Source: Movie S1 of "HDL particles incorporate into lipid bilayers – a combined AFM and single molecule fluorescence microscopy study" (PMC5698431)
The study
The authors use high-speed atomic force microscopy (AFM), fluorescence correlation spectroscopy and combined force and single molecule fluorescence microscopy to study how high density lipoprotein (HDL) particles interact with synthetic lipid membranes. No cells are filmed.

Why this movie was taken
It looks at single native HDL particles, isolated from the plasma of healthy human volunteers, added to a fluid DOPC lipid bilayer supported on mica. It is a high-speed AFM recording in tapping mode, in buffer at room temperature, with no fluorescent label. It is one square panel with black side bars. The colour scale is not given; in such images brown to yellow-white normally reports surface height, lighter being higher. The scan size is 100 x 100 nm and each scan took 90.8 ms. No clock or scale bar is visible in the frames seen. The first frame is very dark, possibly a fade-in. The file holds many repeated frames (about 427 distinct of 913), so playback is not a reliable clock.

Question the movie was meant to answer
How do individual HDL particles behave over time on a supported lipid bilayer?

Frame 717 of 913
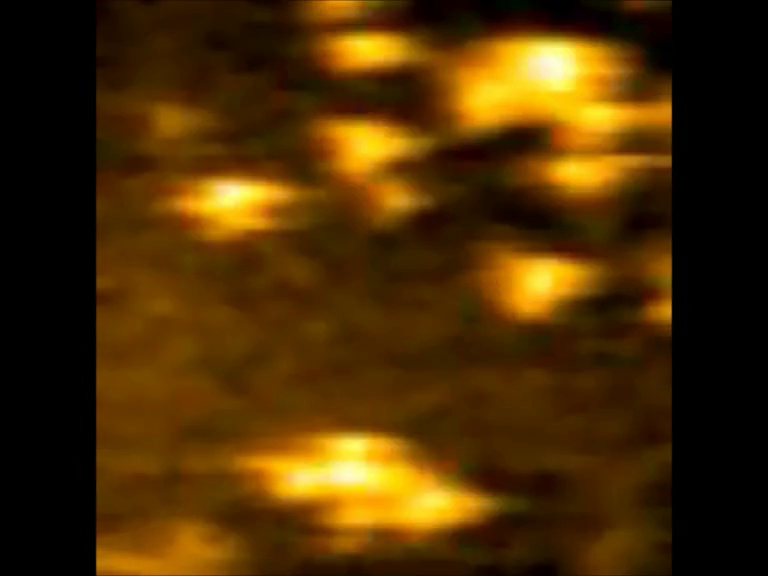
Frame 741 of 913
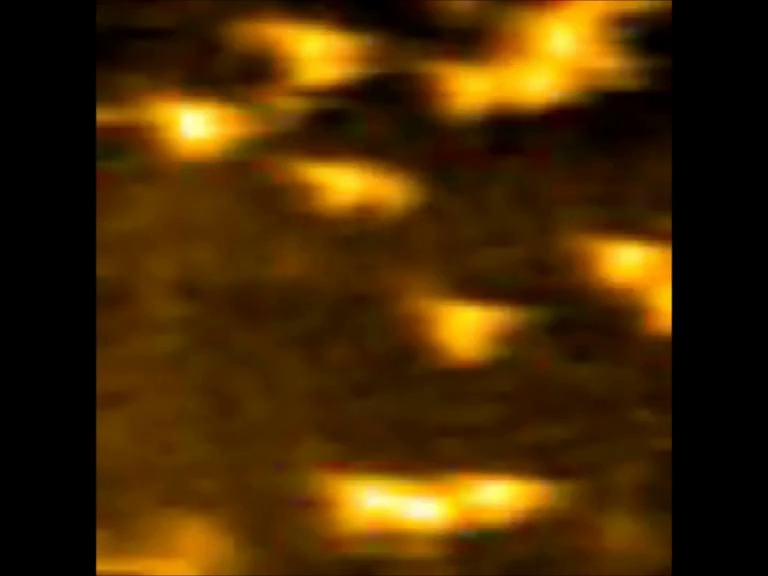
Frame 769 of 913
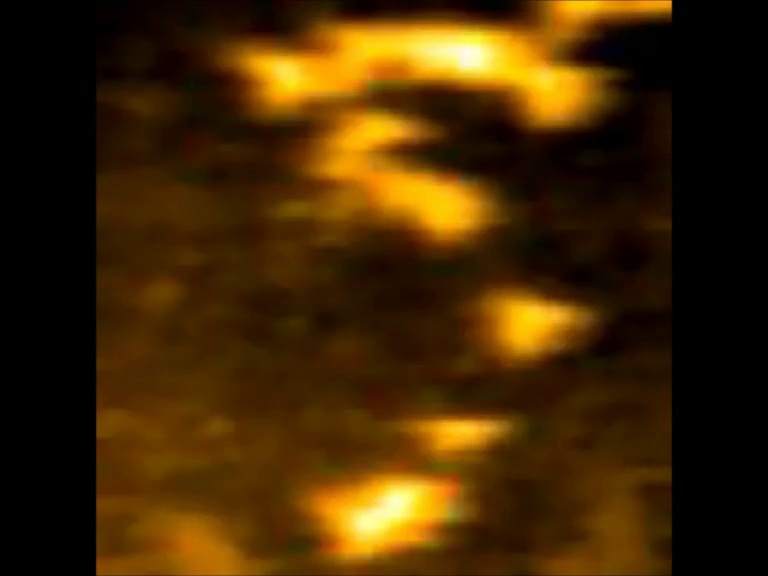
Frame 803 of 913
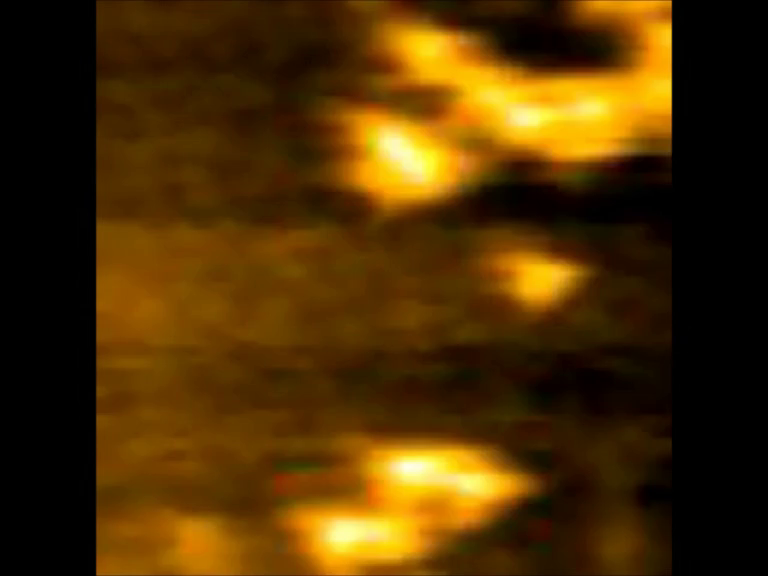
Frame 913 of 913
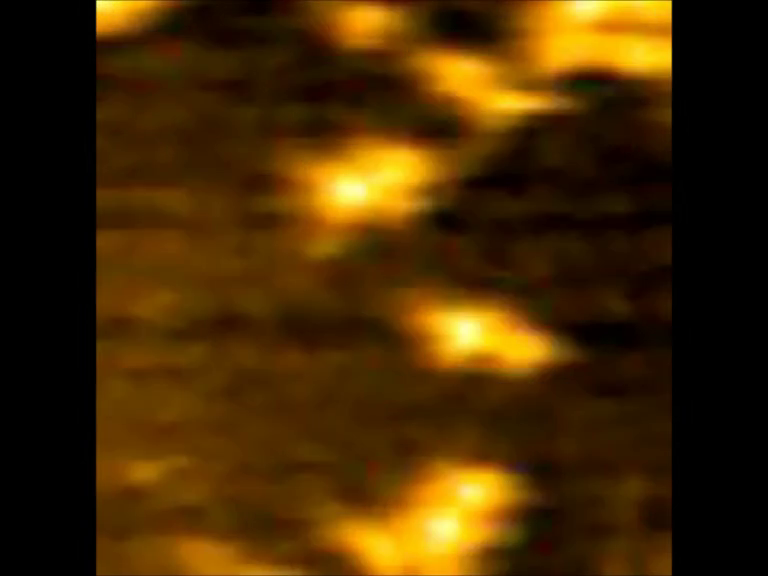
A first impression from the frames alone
A lone HDL particle may hop between two preset sites rather than diffuse over open bilayer. Seen in the sheets: a lone full-height particle stands near one spot at 705, 717 and 731. At 741 it stands within about 2 nm of the row survivor's old site, and by 757 and 769 it is back near the first spot. At 913 a particle again stands on the survivor's site. The jump length matches the distance between the two sites. Inference: the 10 to 20 nm hops, too long for the slow diffusion measured between them, may be site-to-site transfers across a membrane with discrete sticky spots. The summary left these hops as brief detachment or mistaken identity.

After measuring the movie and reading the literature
HDL reuses membrane spots, but two-site hopping fails
In one movie, a lone HDL particle mostly jiggles around one spot on the lipid sheet and touches a neighbouring spot in only 1 of 61 scans, so it does not switch between two fixed places, although about four places in the field are re-occupied to within 2 nm after being vacated.

HDL particles in a fluid DOPC bilayer should drift slowly; the authors report D of 8-10 nm2/s with 40% immobile. The first reader proposed that one lone particle instead jumps between two preset places, A (an immobile particle's old site) and B, 14.5 nm away. The tests that claim needs came out against it.

The still frames were read correctly but skip scans. Tracked scan by scan from 675 to 803, the particle is around B nearly always and at A in 1 of 61 scans, frame 741. At 743, 745 and 747 it is 6-13 nm off A, and by 749 it is at B. A hidden Markov model with a loose excursion state beats one with A fixed by 18 BIC units. Only 1 of 30 late long hops landed near A, as chance predicts (0.61, p=0.48). At 913 the object is a fused pair after several arrivals, not a returning loner, and the B particle had meanwhile merged with the crowd. The reader's own refuting condition, intermediate positions, is met.

Something narrower remains. A lost its stable occupant at about 327 and was held again from 479, about 75 scans later, with density peaks 0.56 nm apart. Across the field, 9 of 45 later dwell episodes returned within 2 nm of a vacated place, against 1.8 expected (p=0.0003). They sit on about four places, two in the crowd, and are not independent. Long hops favour occupancy maxima even with landings at B removed (38 hops, p=0.023 to 0.0003). B was the commonest place outside A in six of six windows, but loosely, and it failed the 2 nm return test.

The lone particle's MSD flattens near 30 nm2, though its spread lies within the range for free diffusion and the paper's pooled MSD keeps rising. Touching pairs have a median spacing of 13.7 nm, so the A-B distance is about one imaged particle diameter. Smearing and identity swaps could explain single steps.

Seen: reuse of places in one field. Untested: why, and whether by the same particle. Mica contact or defects are inferences; neither vacated A nor B shows a mark. Scale is uncertain, since Fig 2A implies about 44 nm against 100 nm in the legend.

The paper reports mobile and immobile fractions only. The nearest opened paper already describes switching, confinement and defect-related immobility in mica-supported DOPC. No second field exists. Verdict: two-site hopping unsupported; spot reuse is a modest new case of known pinning.

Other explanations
1. Discrete two-site hopper (first reader). For: 741 lands on A and A is a real site. Against: 1 of 61 scans at A; 3 of 4 excursion scans off A; fixed-A HMM loses by 18 BIC units; landings at A match chance (1 of 30, p=0.48). With a loose 5 nm radius, 4 of 70 hops count as B to A and 1 as A to B, but these include faint or merged blobs at 609, 901 and 907. About 5%.

2. Free slow diffusion only. For: the paper's MSD is nearly linear; Rg 3.75 nm lies inside the simulated 3.5-8.3 nm. Against: the largest simulated step at D=8.4 is 9.1 nm at 99.9%, against 15.5 nm seen; the MSD plateaus; restoring slopes are strong, though localisation error alone adds to such slopes. About 5%.

3. Caging or contact spacing. For: resolved pairs sit a median 13.7 nm apart, like A-B. Against: B stays preferred while A is empty (331-477, 691-811). About 15% as the main cause of B. Packing against immobile neighbours could also produce some returns in the crowd.

4. Identity swap or tip dragging. For: adjacent crowd; smeared particles at 739, 743. Against: particle count conserved through 739-749; authors report no scan-speed dependence. About 30% for any single 10-15 nm step.

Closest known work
Nearest: PMC4021860 (opened): single sphingolipid-analogue dye in mica-supported DOPC; molecules switch between slow or confined and fast motion, and immobile ones are put down to defects or adherence. Same support and kind of behaviour. Differs in probe and micrometre scale; repeat visits to one spot are not described in the passages read.

PMC5698431 (source; opened): same movie; immobile and diffusing fractions only.

PMC7368039 (opened): HS-AFM of carbon nanotube porins in DOPC-DMPC on mica; Brownian motion, mica interaction named as a limitation. No preset sites in the passages read.

PMC12412613 (opened): HS-AFM of FocA/GlpF; isolated immobilised molecules, no site reuse in the passages read.

PMC8622984 (opened): lipoprotein-membrane review; only reference-list hits.

PMC4997016, PMC8394669, PMC6255864: abstract openings only.

Left as new: HDL-sized particles re-occupying about four nanometre-sized places in one field, not found in the 7 searches done.

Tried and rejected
Rotated-hop null (p<0.001) too easy; replaced by a ring null weighted by smoothed density. Site means from detections chosen within 4.5 nm are centred by selection; replaced by unselected KDE peaks. Counting sequential dwell pairs without checking vacancy (32 of 1281 within 2 nm) mixes in continuous stays; replaced by a check. Small-crop drift registration gave 7 nm jumps and was dropped. A check's A list uses a 6 nm radius, so its single-scan entries include merged neighbours. Feature at vacated A: centre -6 against ring -2 and +1 grey levels (ring sd 15); at vacated B -24 against -26; nothing found, while the dim spot at (51,34) gives 61 against -6. Movie S2 no use.

